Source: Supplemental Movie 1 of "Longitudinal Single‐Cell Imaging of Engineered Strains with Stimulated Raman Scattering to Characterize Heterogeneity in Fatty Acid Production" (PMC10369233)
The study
The authors use stimulated Raman scattering (SRS), a label-free laser-scanning method that detects chemical bonds, to measure fatty acids and protein in living Escherichia coli, including strains engineered to make free fatty acids, and to follow the same cells over time.

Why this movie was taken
Repeated laser scanning can harm small cells, so it accompanies the long-term SRS imaging of the wild-type strain, which is not engineered to make free fatty acids. Cells sit on an agarose pad with M9 minimal medium in a stage incubator at 31 °C. These are wide-field transmission images, with no fluorescent marker or dye; the SRS images themselves are not shown. It is a single panel. The white box marks the region scanned by the SRS lasers; the area outside was not scanned. The stated longitudinal settings are 25 mW Stokes, 15 mW pump, 230 nm steps. The printed clock runs from 11.0 to 21.5 h over 22 frames (about 30 min apart if evenly spaced); its zero point is not stated for this movie. Scale bar 20 µm.

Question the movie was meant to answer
How do cells in the laser-scanned box behave over time compared with cells outside it?

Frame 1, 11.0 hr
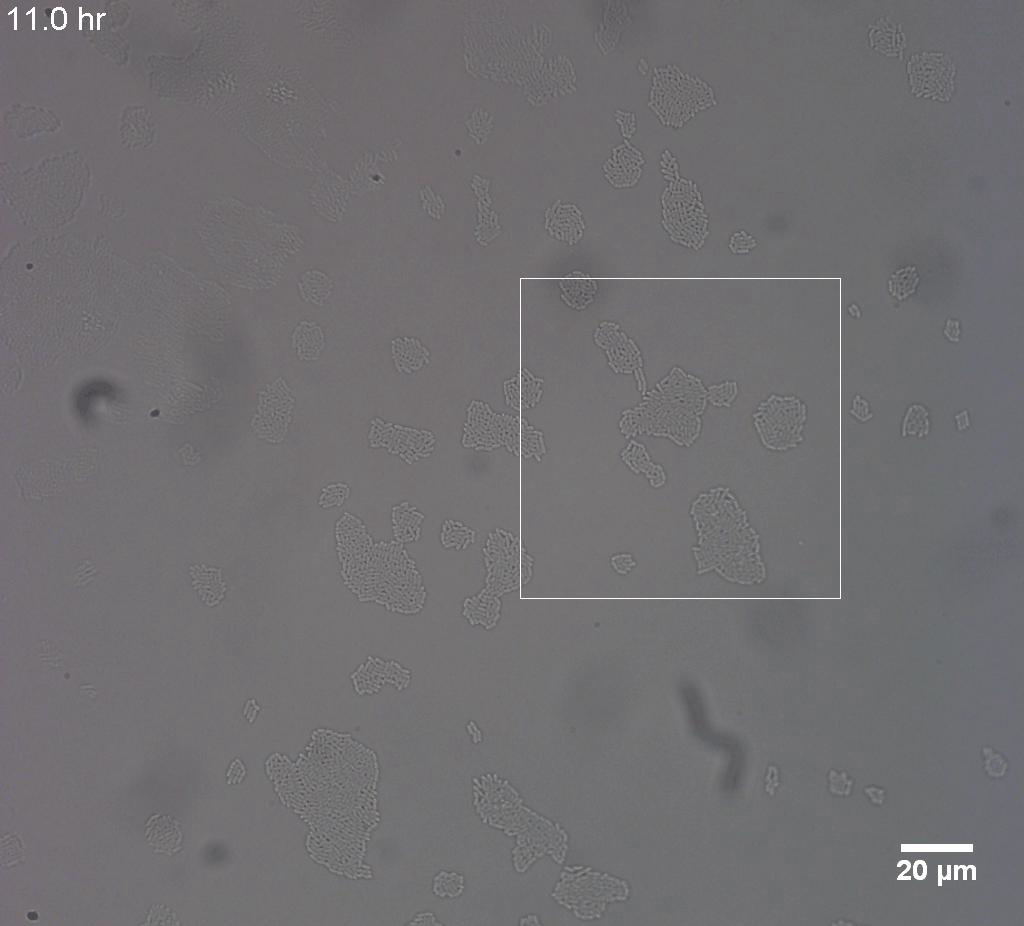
Each patch is a microcolony of wild-type *E. coli*, pressed between agarose and glass so that daughters of successive divisions stay side by side, mostly in a single layer. Each rod elongates by inserting new wall and membrane, then divides at mid-cell. In M9 minimal medium the cells must build their amino acids and lipids from simple nutrients. In wild-type *E. coli*, new fatty acids go mainly into membrane phospholipids, and acyl-ACP feedback restrains overproduction, so little free fatty acid is expected. The experiment asks whether repeated SRS scanning disturbs this growth, since focused pulsed light can injure cells through heating or nonlinear absorption. Damage could appear as stalled expansion, filamentation or lysis.

At 11.0 h the population has already grown: colonies range from a few cells to well over a hundred, probably reflecting different founder numbers, lag times and mergers. Cells inside the box are short, tightly packed rods like those outside, with no obvious filaments or lysed ghosts, so no gross injury is visible, although the frame does not say how much scanning has occurred. Several colonies straddle the boundary, offering close internal comparisons. The faint colonies at upper left are probably out of focus rather than dying.

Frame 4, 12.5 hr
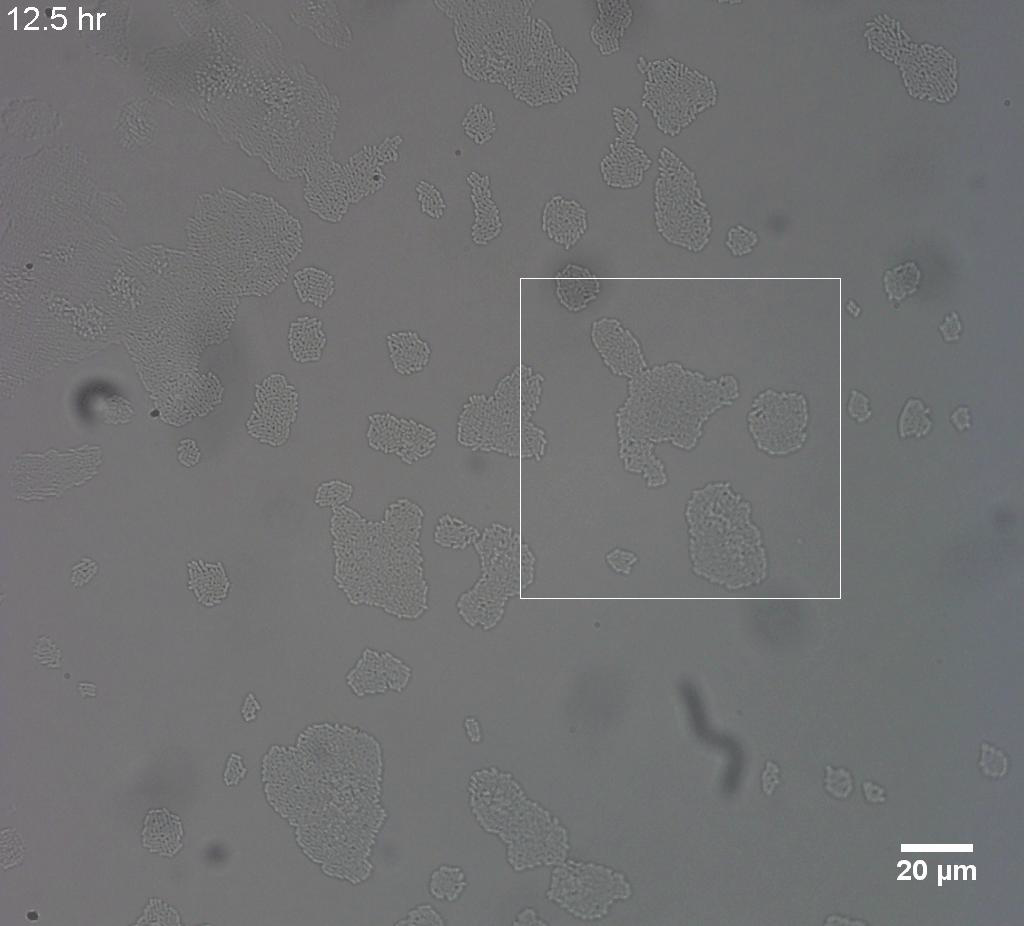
The microcolonies keep growing on both sides of the box boundary, so scanning has not visibly stopped biosynthesis or division. Since daughters stay in place, each round of elongation pushes neighbours outward. Inside the box, the central colony fuses with its satellites and the isolated round colony widens by roughly a sixth. Outside, a large colony fills its notch by absorbing a neighbour, while two clusters straddling the box's left edge join into one. No filaments or ghosts stand out in either region.

By eye, colony area rises by only a few tenths in 1.5 h, short of a doubling. Such slow growth probably reflects minimal medium at 31 °C, perhaps with local nutrient depletion, and it occurs outside the box too. The interior of the lower boxed colony looks mottled, as does part of a large unscanned one; crowded cells may be starting to stack, which would make area understate growth. The upper-left cells sharpen into packed rods as focus shifts, supporting the earlier out-of-focus reading.

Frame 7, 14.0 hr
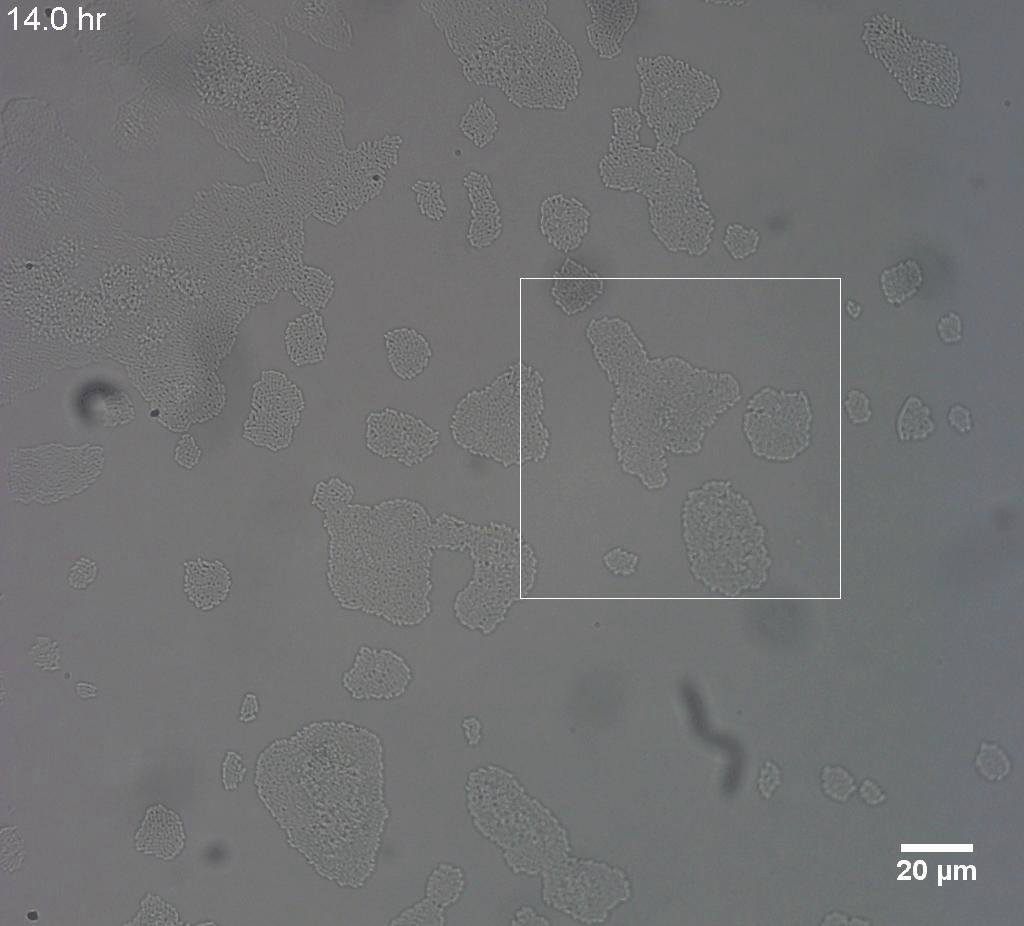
Crowding now pushes the largest colonies to grow upward as well as outward. In the big unscanned patches far from the box, small grainy islands at interior sites enlarge and multiply, so cells there are probably being squeezed into a second layer. In other *E. coli* colonies under agarose, cells escape the plane when sideways squeezing from growth and friction overcomes the vertical pressure of the agarose, often where two colonies collide (PMC4208374). Focus drift alters the texture, but the islands broaden around persistent sites. Because these cells were never scanned, the islands do not require laser injury; the similar mottling of the lower boxed colony can have the same cause.

Colonies also keep spreading and meeting. Outside, the large patches join late in the interval, and the formerly notched colony links to one straddling the box's left edge; inside, the central colony fills in around its satellites. The isolated boxed round colony widens by roughly a tenth, much like similar unscanned ones, without obvious filaments or ghosts. Growth therefore remains comparable by eye, although stacking makes area a weaker measure.

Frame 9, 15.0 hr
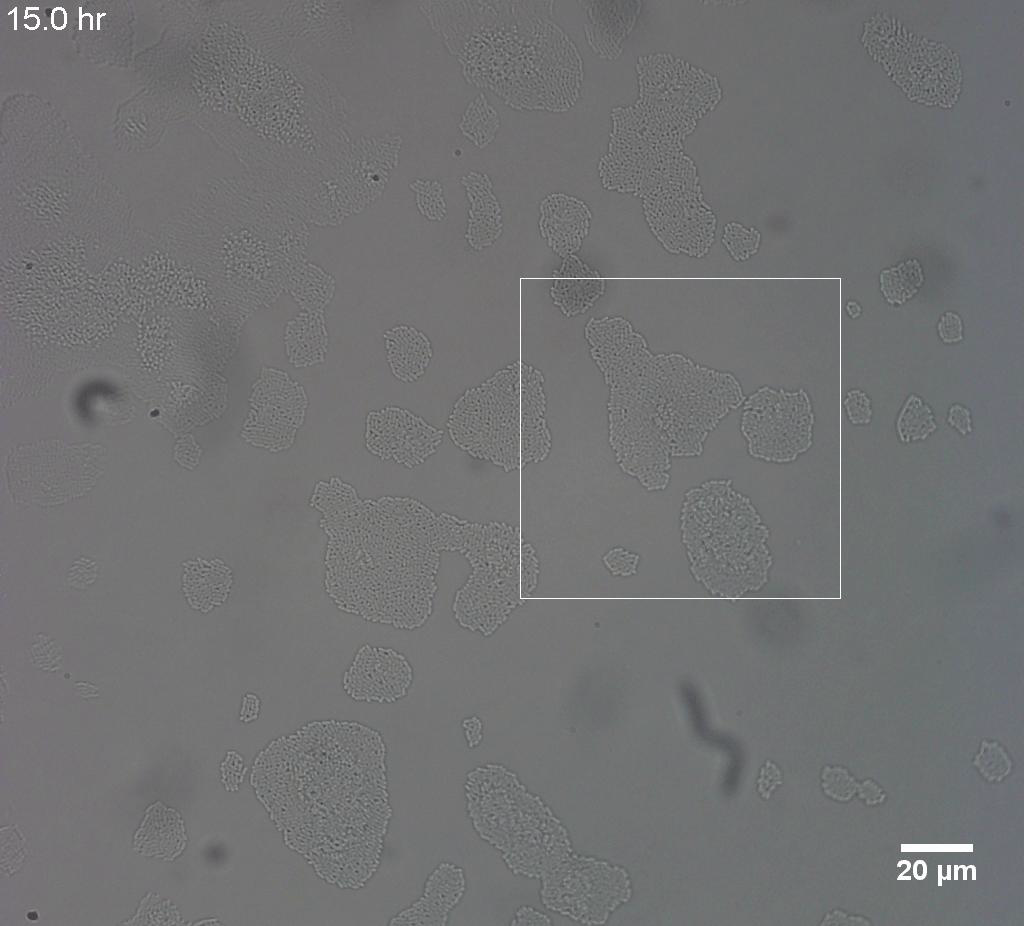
Cells keep growing and filling gaps on both sides of the box boundary, but expansion is slow. Outside, above the box, cells close the cleft between two joined lobes over the hour, since rods elongating from both flanks push into the same small space. Inside, the central colony's right lobe advances until it meets, or almost meets, the round colony, which widens by only about 5%. Isolated unscanned colonies gain roughly 5 to 10%, a difference too small to judge by eye. Even small colonies that still look single-layered enlarge little, so stacking alone cannot explain the slow spread; cells on both sides probably share a nutrient, oxygen or temperature limit.

In the upper-left patches, the base layer blurs while the grainy islands stay crisp, so those cells probably sit at a different height, which supports a second layer. A similar small island persists in the central boxed colony. No filaments or ghosts are evident in the scanned cells.

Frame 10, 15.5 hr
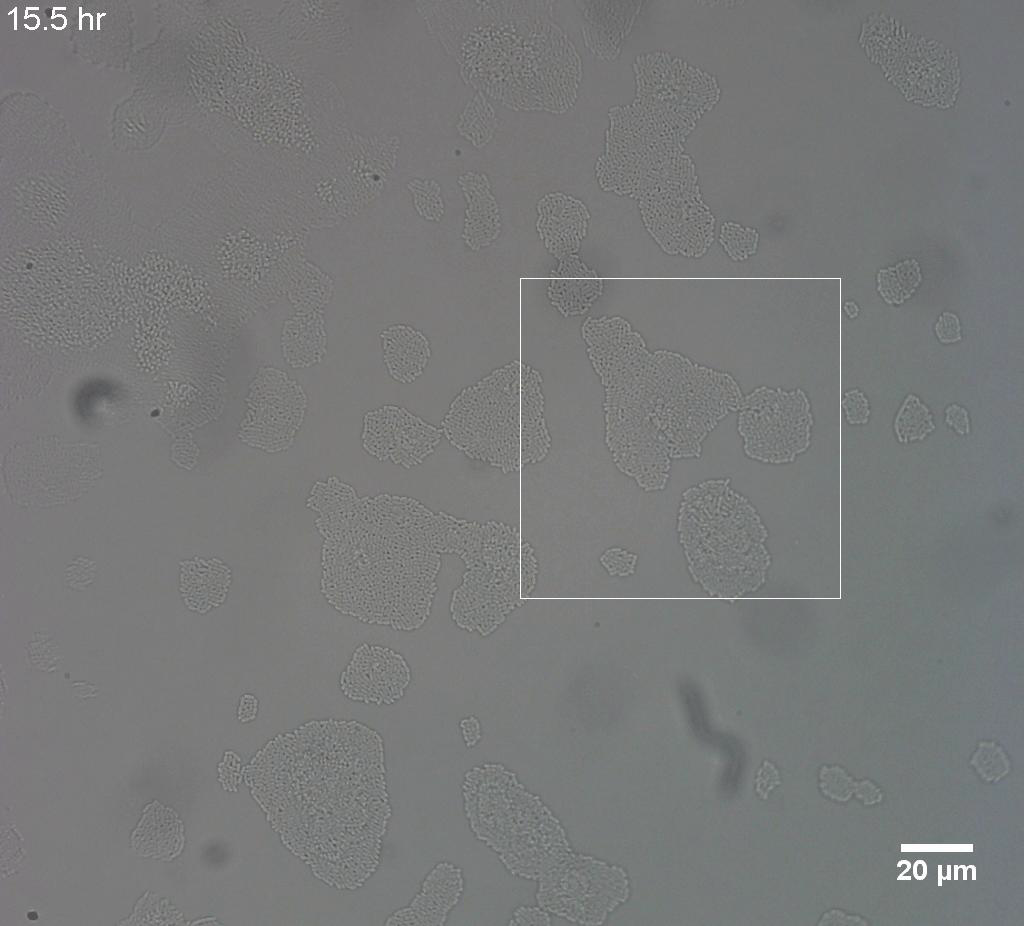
Cells at colony edges are still advancing, but by only about a rod's width, so the main visible result is that narrow gaps close. Outside the box, the large lower colony reaches its small neighbour, and another unscanned colony comes to touch the one straddling the box's left edge. Inside, the central colony's right lobe now appears to meet the round colony. These contacts show that edge cells can still push outward on both sides of the boundary, although half an hour is too short to compare rates by eye.

In the upper-left patches, far from the laser, two small grainy islands stand out more clearly within one colony, and the established ones persist. Cells there are probably still entering an upper layer, but the base layer blurs further, so a focus shift may exaggerate the change. The boxed colonies keep their earlier texture, and no obvious filaments or ghosts appear among the scanned cells.

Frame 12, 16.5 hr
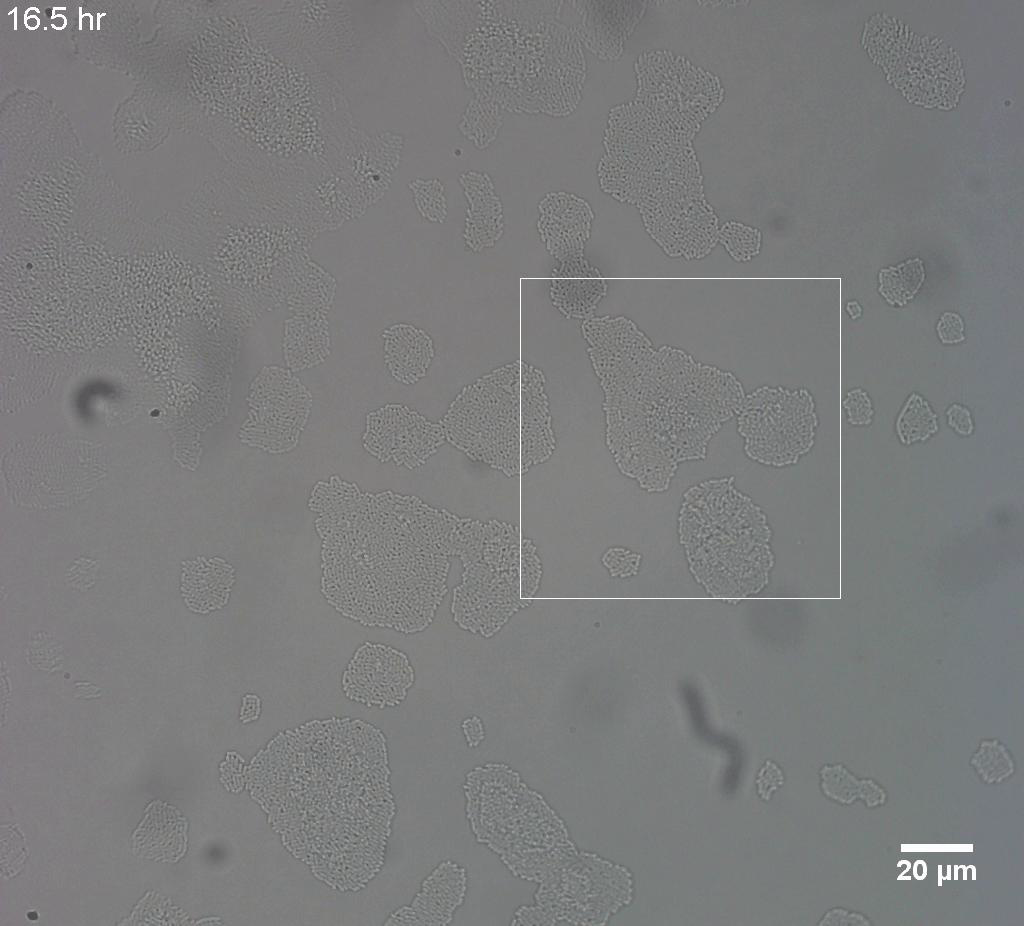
Cells in the crowded patches far from the laser are now spreading sideways within their upper layer. Over the hour, grainy islands that were separate in the left-hand patches extend toward each other until they form a nearly continuous sheet. Once lifted off the base layer, cells probably keep dividing there while more are squeezed up from below, although focus may exaggerate the change.

Scanned cells appear to make the same transition. The small island in the central boxed colony widens into a broader mottled patch, and a similar one becomes clearer in the colony straddling the box's left edge, mostly on its unscanned side. Stacking therefore seems to follow crowding, not laser exposure.

Edge growth also continues: cells fill the notch in the central boxed colony, while outside, several neighbouring colonies come into contact. The boxed round colony widens by about 5%, close to similar unscanned colonies within the error of judging by eye. No obvious filaments or ghosts appear in the box.

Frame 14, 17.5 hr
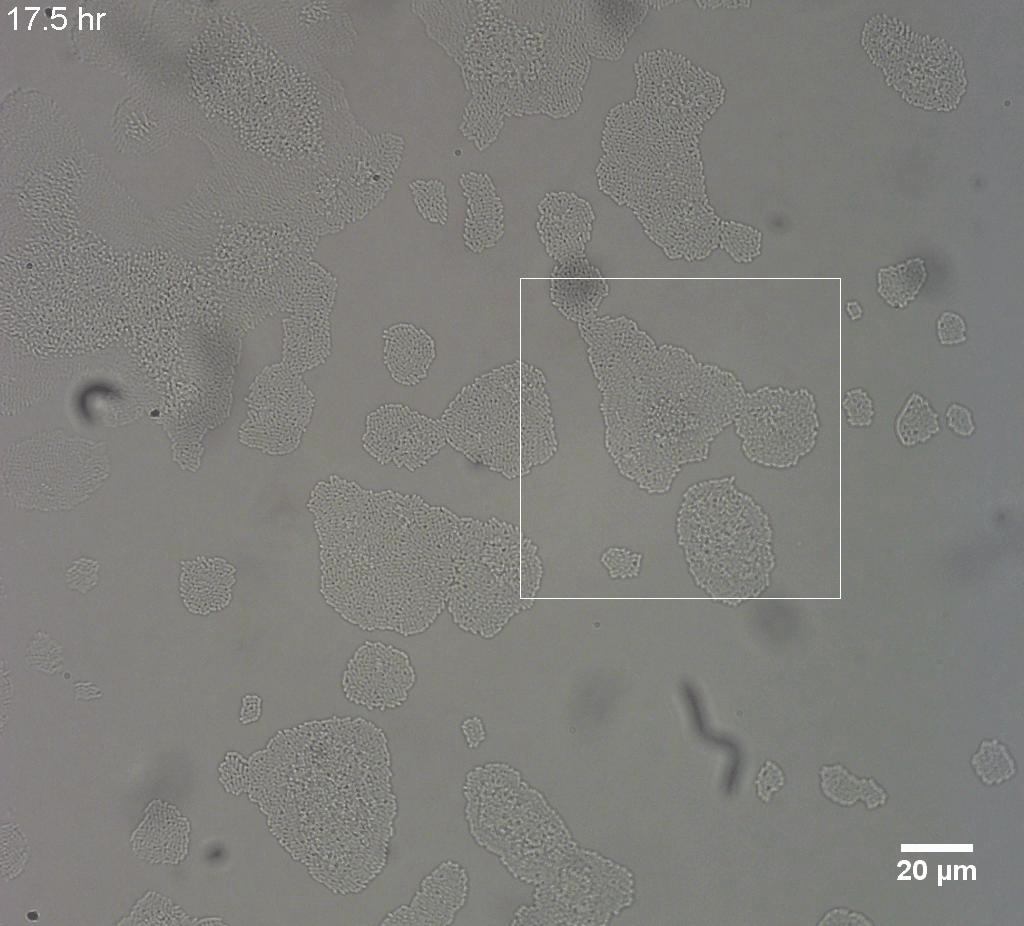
Cells on both sides of the box boundary are still growing slowly, and the clearest evidence is that they fill the remaining gaps. The cleft between the large formerly notched colony and the one straddling the box's left edge narrows over the first half hour and is almost closed by the end, as rods elongating from both flanks push into it. Inside the box, the tip of the central colony makes contact with the colony straddling the upper edge, and its junction with the round colony broadens. The round colony now carries a small mottled patch on the side facing that junction, so cells there may also be leaving the plane.

Isolated colonies widen by only about 3 to 6%, including the small boxed one and similar unscanned ones, and the round boxed colony adds little more, so no growth penalty from scanning is visible. The scanned cells show no obvious filaments or ghosts.

In the upper-left patches, focus has shifted toward the base layer, revealing packed rods around the grainy areas. This supports two levels of cells there, but the shift prevents judging whether the upper layer spread further.

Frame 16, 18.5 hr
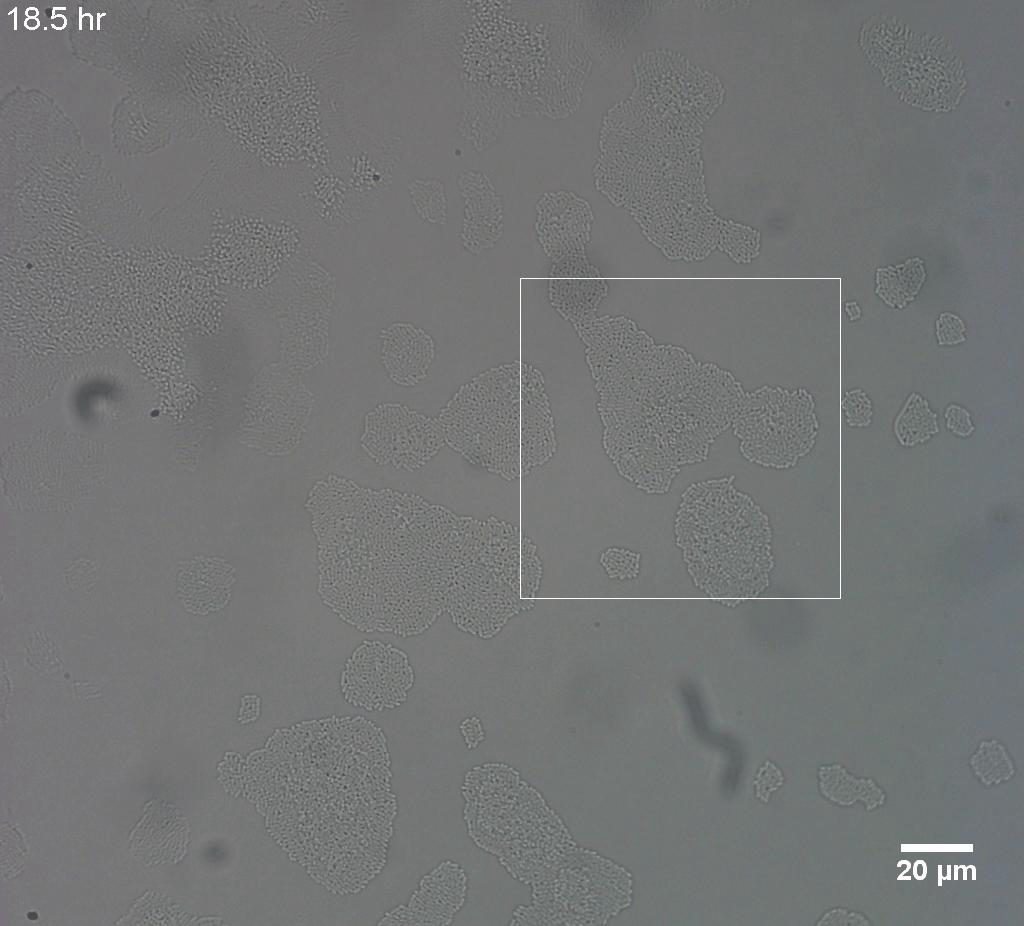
Sideways growth has almost stalled on both sides of the box boundary. Over this hour, the round, oval and small boxed colonies and the isolated unscanned colonies gain only about 1 to 4% in width, less than a rod's width. Because unscanned cells slow as much as scanned ones, the population is probably nearing a shared limit in nutrients or oxygen, perhaps entering stationary phase, rather than suffering laser injury. Cells this slow, however, offer a weaker test for a growth penalty. Some scanned cells still advance: the new bridge between the central colony and the one straddling the box's upper edge thickens.

In the upper-left patches, the base-layer cells blur while the upper-layer cells sharpen. Two small clusters near the patch's right-hand tip stand out again at the sites where they were clear at 15.5 and 16.5 h. Their return is due to focus, so it is not evidence of new stacking, but cells that recur at one height and place strengthen the case for a small second layer. Scanned cells remain packed short rods without obvious filaments or ghosts.

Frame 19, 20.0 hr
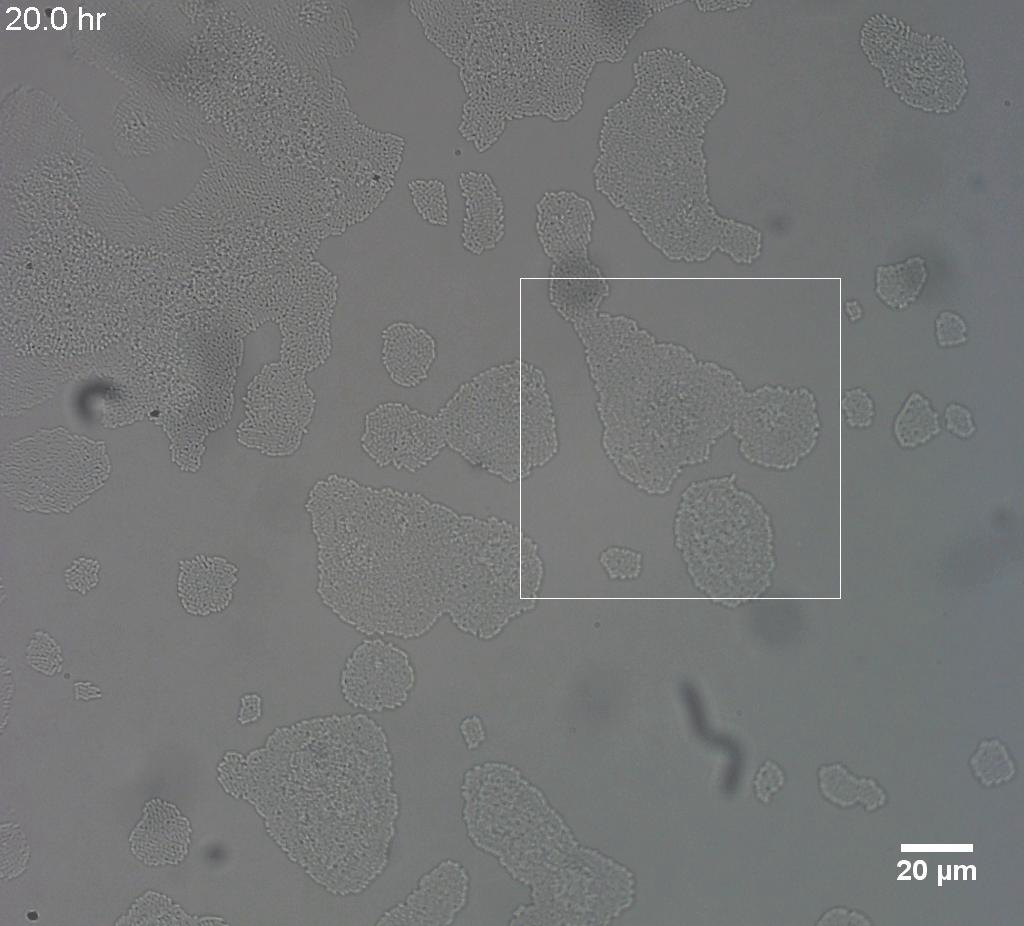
Cells on both sides of the box boundary have now almost stopped expanding. Over 1.5 h, the oval and small boxed colonies and most isolated unscanned ones change in width by no more than about 2%. The round boxed colony's free edge also barely moves, and the gap between the central and oval boxed colonies stays open. A residual advance is visible outside, where the large formerly notched colony and the round colony below it move about one rod's width closer. Wide colonies can reveal such slow growth best, because the small elongation of many rods adds up at the edge. The shared slowdown continues to favour nutrient or oxygen limitation over laser injury. In *E. coli*, ppGpp shifts resources from ribosomes to stress-response proteins (PMC10828813); these cells may be making that transition, though transmission images cannot show it.

Focus returns to the base layer far from the laser, revealing packed, intact rods around the grainy islands. The broad islands persist, supporting stacking. The two small tip clusters fade in this plane, as they did at 17.5 h, which fits cells lying above the base layer. The apparent spread of these patches is therefore not growth. Scanned cells still show no obvious filaments or ghosts.

